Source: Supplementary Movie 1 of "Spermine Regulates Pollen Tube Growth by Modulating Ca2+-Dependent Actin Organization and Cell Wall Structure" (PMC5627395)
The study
The authors germinate pear (Pyrus communis cv. Williams) pollen in vitro, add the polyamine spermine to the growth medium 60 min after the start of germination, and examine tube growth and shape, cytosolic calcium, pH, the cytoskeleton, organelle traffic and the cell wall.

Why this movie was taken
It belongs to the organelle-tracking part of the work. It is a single grey-scale transmitted-light view (it looks like DIC, but the caption does not name the optics) of the end region of one living pollen tube treated with 100 µM spermine. There is no fluorescent marker; organelles are seen by their own contrast. The white ellipse was drawn by the authors to mark an area of interest and is not part of the cell. Scale bar 10 µm. There are 43 frames; the methods give one frame every 0.5 s for organelle tracking, but no clock is printed and the interval is not stated for this file. The time since spermine addition is also not given.

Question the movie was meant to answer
How do organelles move in this part of a spermine-treated tube, inside the ellipse and outside it?

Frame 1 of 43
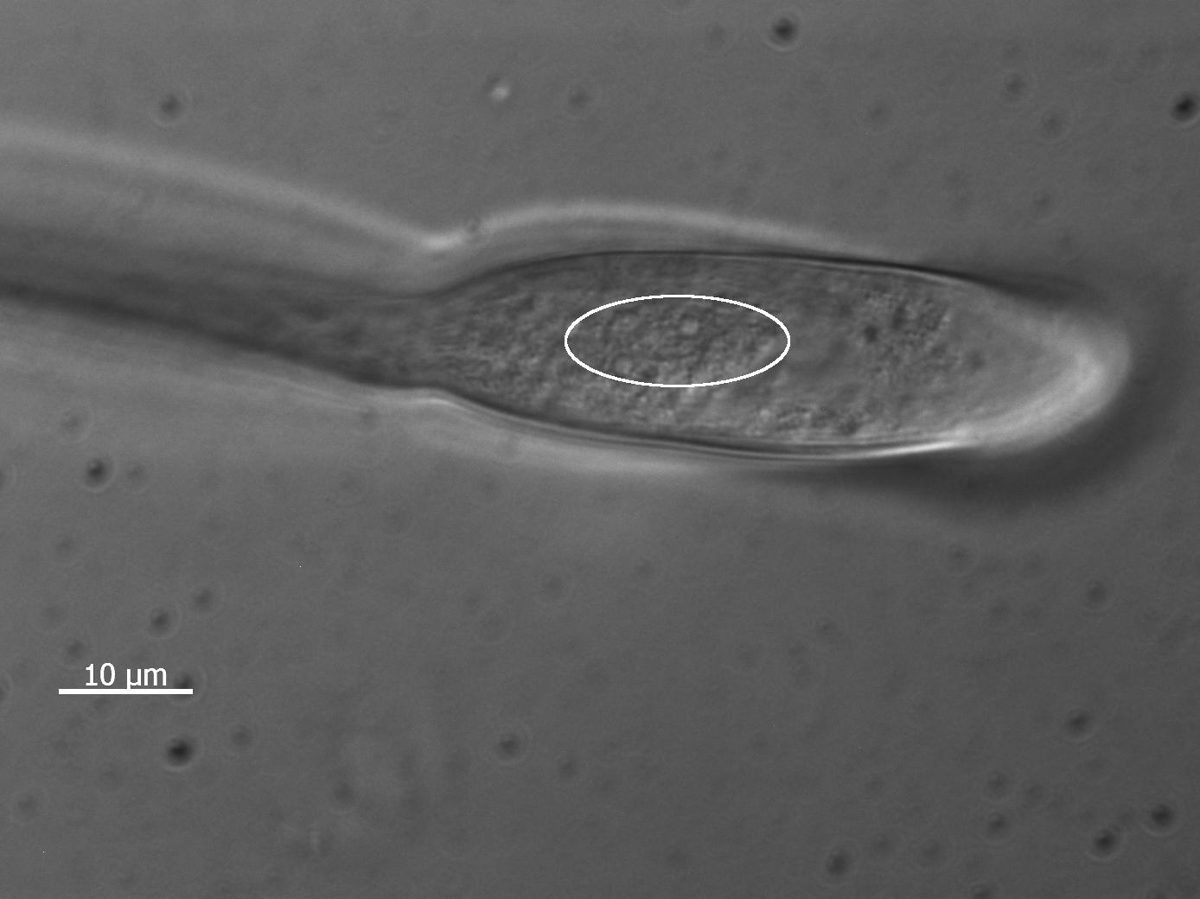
A pear pollen tube is a single cell that elongates only at its tip, where secretory vesicles fuse and deliver new membrane and pectin. In healthy angiosperm tubes, myosins carry organelles forward along cortical actin bundles and back through the core, a "reverse fountain" that turns around behind the apex, where larger organelles stop and reverse near the subapical actin fringe while vesicles pass through [PMC6321563]. Spermine could disturb this system through ions, actin or the wall, and this movie tests whether organelle traffic still follows its normal paths.

This tube has already lost its cylindrical shape. Beyond a narrow neck, about 7 µm wide where the tube leaves the focal plane, the end has swollen to roughly 15 µm, which suggests that growth spread sideways after the wall or the site of secretion changed; the swelling probably followed spermine, though its onset was not filmed. The cell still looks intact, with a continuous wall and a cytoplasm packed with granular organelles, both in the marked central region and around it. Coarser, darker granules gather toward the apex, while the extreme tip looks smoother, perhaps a remnant clear zone, although the dome is out of focus. A single frame cannot show whether organelles are streaming, circling or merely jiggling.

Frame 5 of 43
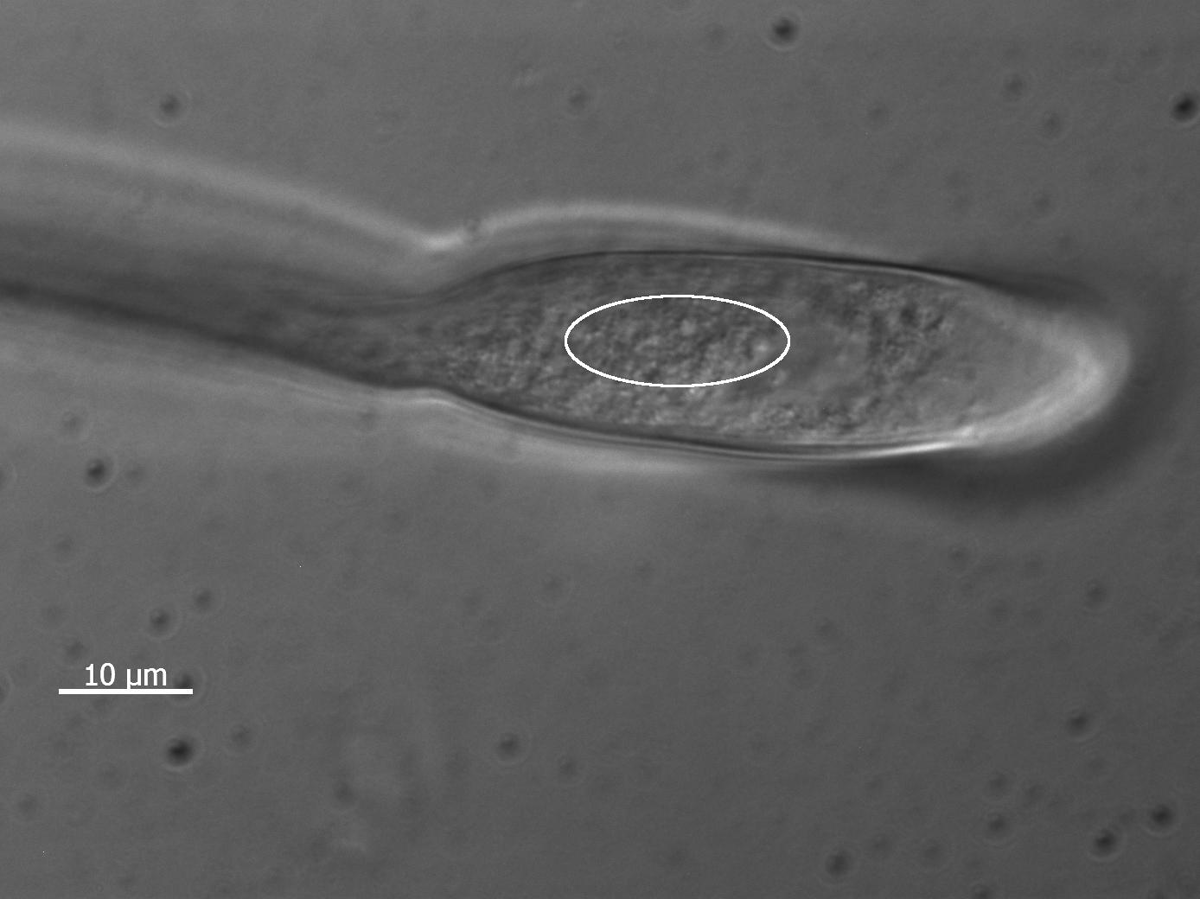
Organelles in this tube are still moving, but not all together: those outside the marked core rearrange more than those within it. In the ellipse, one bright, round organelle keeps almost the same position, shifting by no more than a few tenths of a micrometre, while fainter granules around it change in contrast without moving off in a shared direction. Along the flank opposite the coarse apical cluster, by contrast, several granules near the wall slide about a micrometre toward the neck. In the cluster itself, some dark granules fade or leave focus while another stays near its place.

Actomyosin transport therefore probably persists at the periphery, whereas the core organelles may be crowded, or cut off from actin tracks that would normally carry them rearward. Neckward movement beside the wall is unexpected, because cortical tracks in other pollen tubes mostly carry organelles tipward; 2 s of movement is too little to call it a stream. Brownian jostling could explain the small movements inside. A smooth patch between core and apical granules persists, possibly a vacuole or nucleus. The wall outline does not change, but at 0.5 s per frame this is about 2 s, too short to judge growth.

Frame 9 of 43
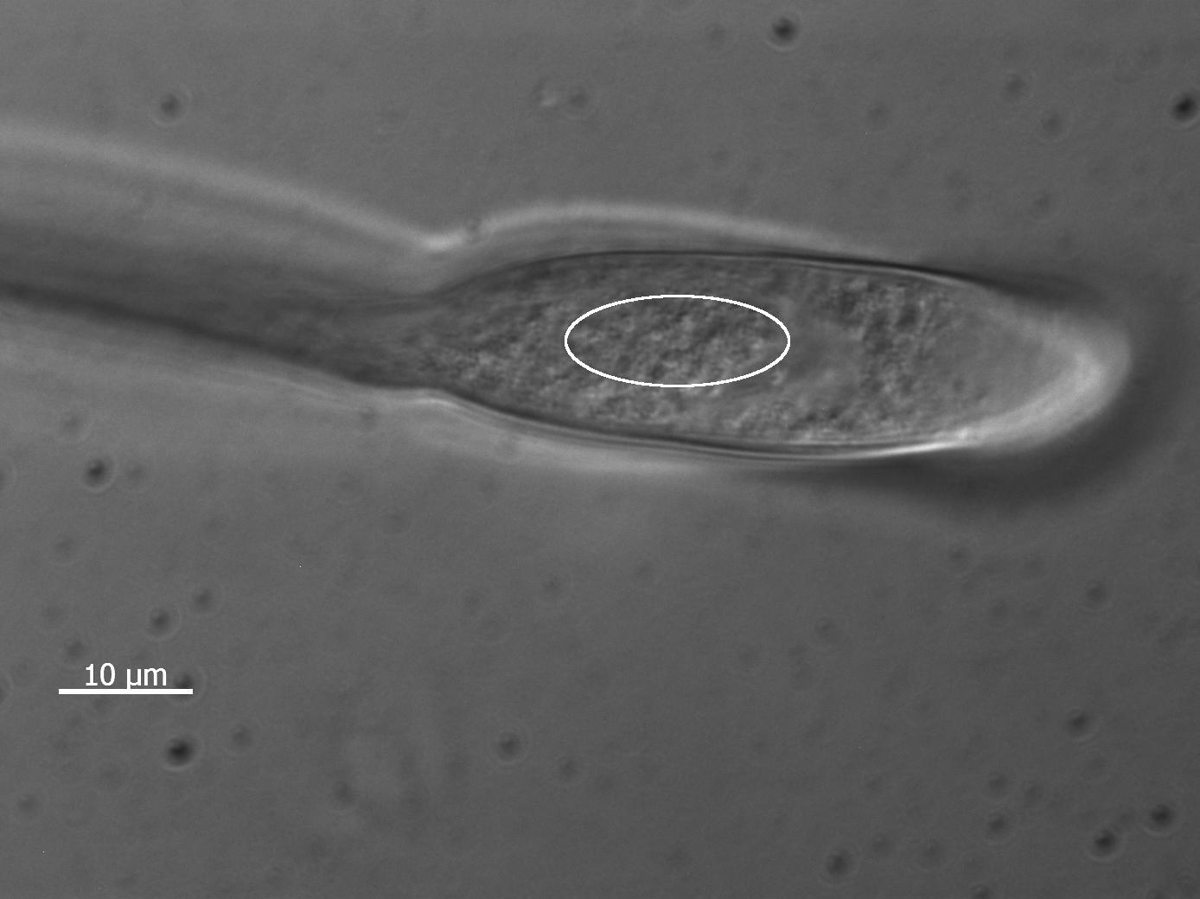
Organelles outside the core of the swelling now travel along it, while those inside still go nowhere in particular. Two round organelles in the ellipse hold their places to within a few tenths of a micrometre, and the one nearer the apex fades by the end, probably by leaving the focal plane. The surrounding granules change texture without a shared drift, which fits local jostling or short, undirected movements better than rearward streaming.

Outside, the flanks do not agree. Coarse granules come into view beside the smooth patch and this group seems to shift one to two micrometres tipward, joining the subapical cluster at somewhat under 1 µm/s; turnover through focus makes this tentative. Along the opposite flank, granules close to the wall keep sliding neckward, one by about 1.2 µm in 1.5 s. Speeds near 1 µm/s in opposite directions fit myosins pulling along separate peripheral actin tracks, and a neckward path beside the wall would be the reverse of the usual fountain. The smooth patch persists although its border alters, suggesting a body that organelles pass around. The wall outline shows no measurable growth.

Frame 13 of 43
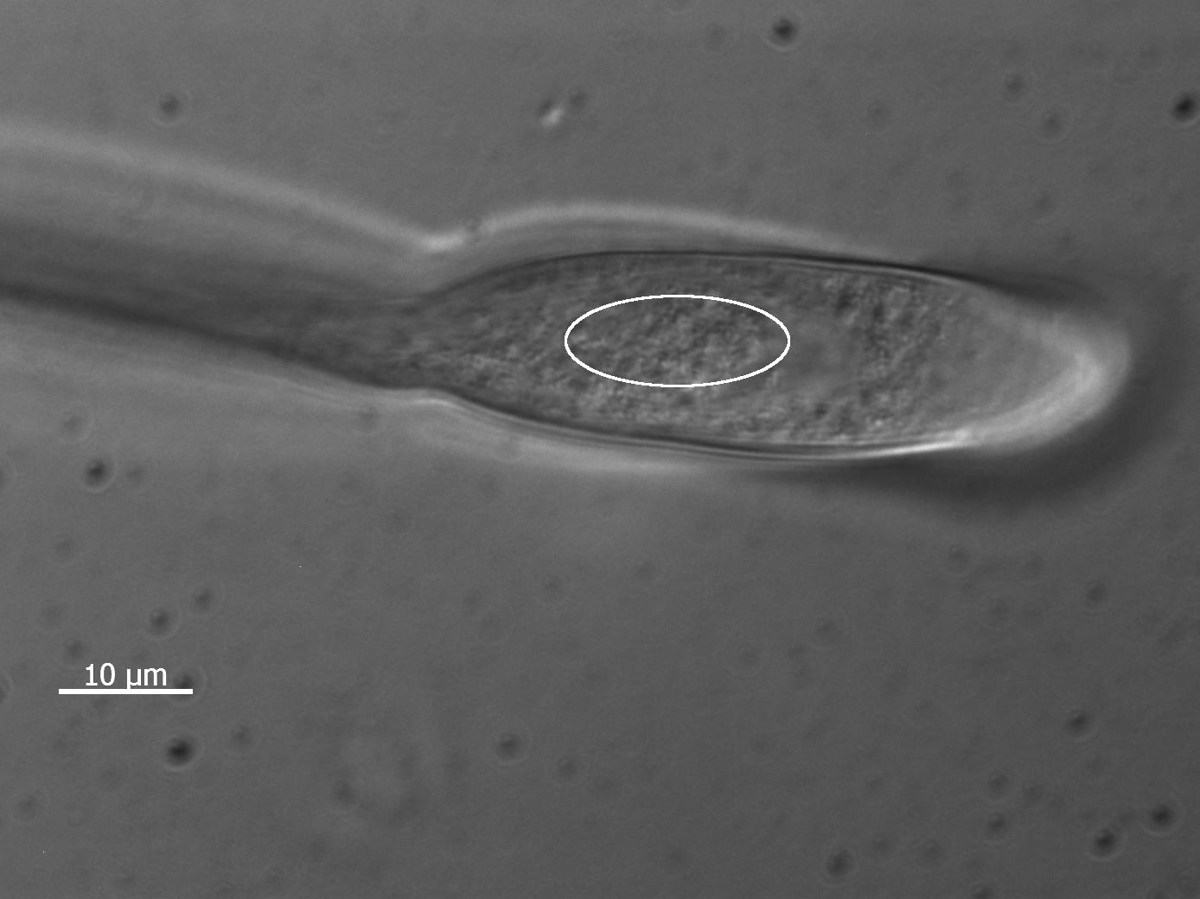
Organelles beside the wall stream toward the neck while the core stays put. Along the flank opposite the coarse cluster, three round organelles slide neckward by roughly 1.5 to 2 µm over these 2 s or less, about 1 µm/s if frames are 0.5 s apart. Another, at rest nearby until now, sets off the same way. A start from rest followed by steady travel is how cargo behaves when a myosin engages an actin track, and jostling would not keep such a direction.

In the marked core, granules keep most of their neighbours from one frame to the next, changing more slowly than those around it, and the population neither drifts rearward together nor thins out. Crowding, tethering or a lack of usable tracks would look like this; intact rearward bundles should carry neighbours off together. Closer to the apex, the coarse granules change partners while their cluster stays behind the smooth tip, and the earlier tipward shift there comes to a halt. The smooth patch beside the core now shows a faint rounded border, which favours a discrete body, perhaps a vacuole or nucleus. The tip does not measurably advance.

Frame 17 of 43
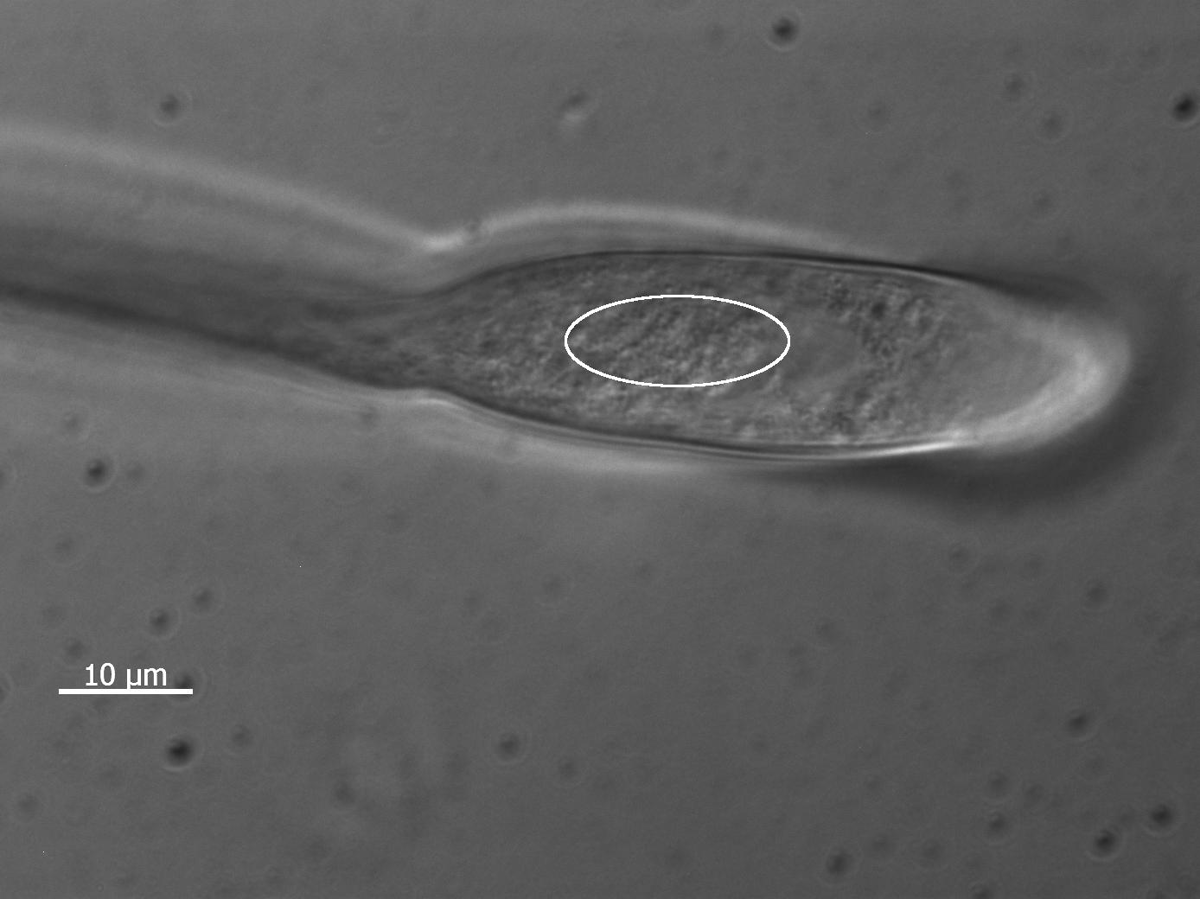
Two organelles continue their run toward the neck beside the wall, while organelles in the core barely move. Along the flank opposite the coarse cluster, a bright round organelle travels about 2.4 µm and one behind it about 1.9 µm in these 2 s, each keeping its direction, so a peripheral track probably still supports myosin transport. Inside the ellipse the grain changes only gradually and at times lines up in short oblique rows, but no row travels rearward. The rows could be organelles lying along disordered actin, although directional optical contrast can produce similar streaks from random crowding.

Between the core and the apical cluster, the smooth region becomes cleaner, roughly 5 µm across, with coarse dark granules bordering its tipward side. This strengthens the case for a discrete vacuole or nucleus that excludes organelles; granules passing out of focus above it, or a slight rise of the body into focus, would explain the change without real enlargement. The dark granules of the coarse cluster regroup but stay within about a micrometre, so not every peripheral organelle is on a moving track. The apical dome remains smooth and does not measurably advance.

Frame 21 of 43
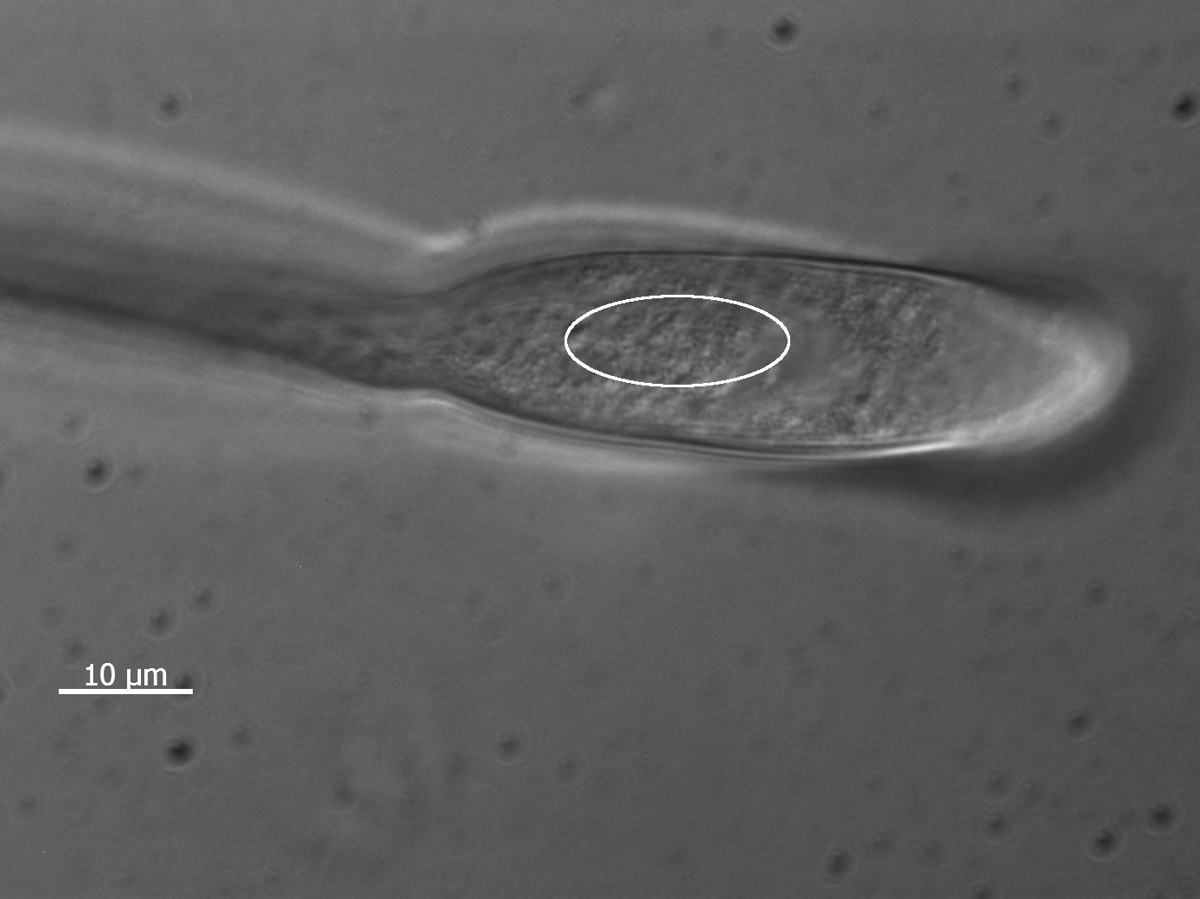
Neckward transport along the periphery speeds up: the bright organelle beside the opposite flank covers about 3.4 µm in these 2 s, or 1.7 µm/s, as it nears the neck, with the second organelle following behind it. On the flank of the coarse cluster, beside the core, another organelle also moves neckward by about 2.4 µm. Both flanks beyond the middle of the swelling therefore carry cargo rearward next to the wall, where the usual reverse fountain would send it tipward. Actin tracks whose polarity has changed, or a return stream displaced from the core, could do this.

In the ellipse, organelles show only short shifts near its edges, some tipward and some neckward, and the oblique rows do not persist as tracks. In front of it, coarse granules form a more continuous band across the tube between the smooth body and the clear apex. This exchange stays behind the dome, so something still keeps large organelles out of the tip, perhaps a remnant actin fringe or simply packed vesicles. The smooth body looks less cleanly outlined again, which supports granules passing above or below it. The wall and tip stay in place.

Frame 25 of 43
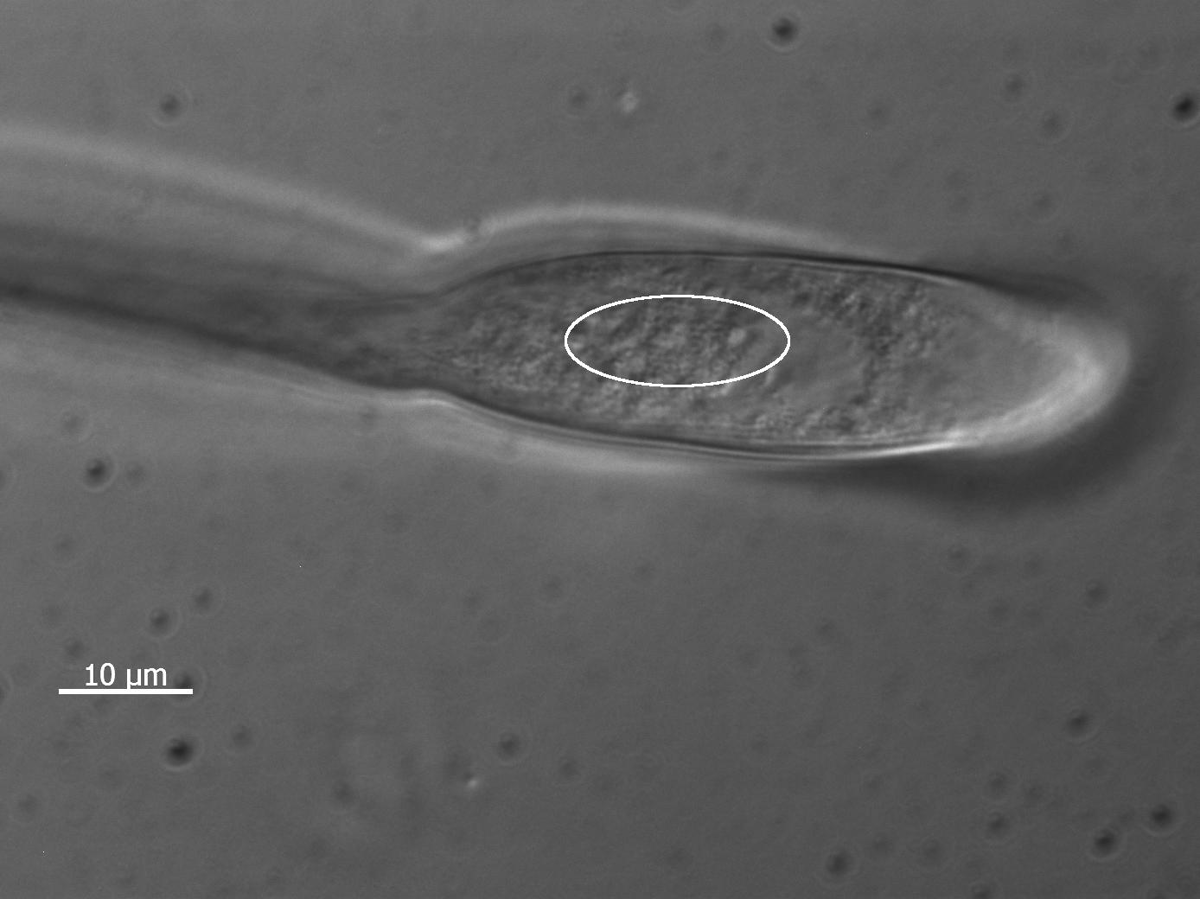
Inside and outside the ellipse, organelles now behave plainly differently. A round body about 1 µm wide near the apical end of the core emerges from the grain and sharpens over about 2 s, yet shifts sideways by only about half a micrometre. It probably rises into focus or loses the granules covering it, and is either off its tracks or held by crowded neighbours. Granules around it look coarser and share no rearward stream. In the same 2 s, the second organelle beside the opposite flank runs about 2.6 µm toward the neck, so myosin transport is probably available at the periphery but not reaching most of the core.

Elsewhere outside, dark granules regroup into an arc along the tipward side of the smooth body, whose rounded border is clear again. Its return supports one persistent vacuole or nucleus, intermittently veiled by moving organelles. Granules in the neck become indistinct as the tube leaves focus there, so delivery into the shank cannot be confirmed. The wall and smooth apex do not measurably advance.

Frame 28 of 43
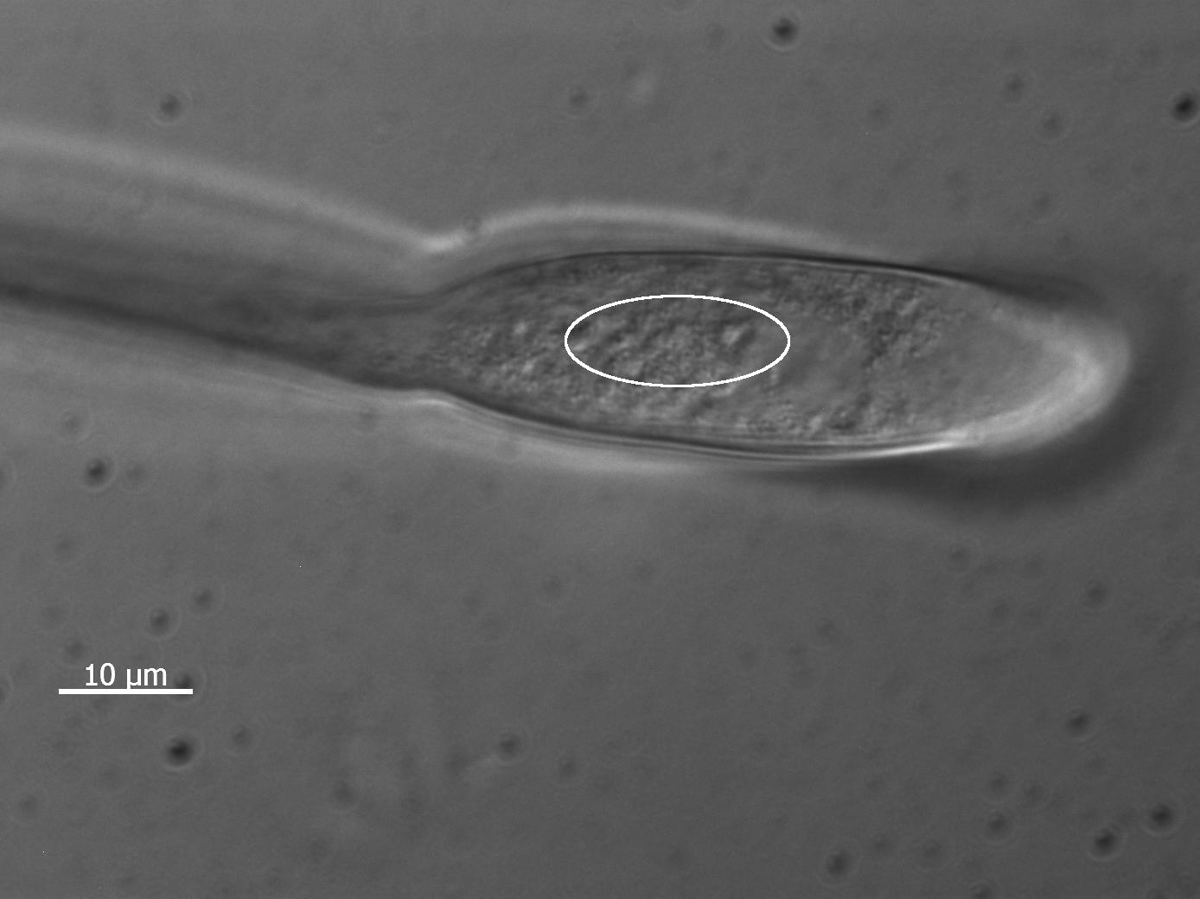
The core organelles remain confined while organelles beside the wall keep travelling. The round organelle near the apical end of the ellipse stays within a few tenths of a micrometre for the whole 1.5 s or so, though its outline and brightness flicker, as if it rocks in place or small granules pass over it. Over the same time the organelle followed along the opposite flank advances another 1.3 µm toward the neck. Now that the core organelle has been watched for longer, confinement or tethering looks more likely than a brief pause between myosin-driven runs. Its neighbours reshuffle without a common stream.

Not everything outside is on a track: a bright organelle appears between the ellipse and the neck and then hardly moves, so it probably rose into focus rather than arriving from the shank. Coarse dark granules beside the smooth body gather and partly disperse without a path I can trace. The wall edge stays equally sharp, so organelle movement explains these changes better than focus drift. The tip does not measurably advance.

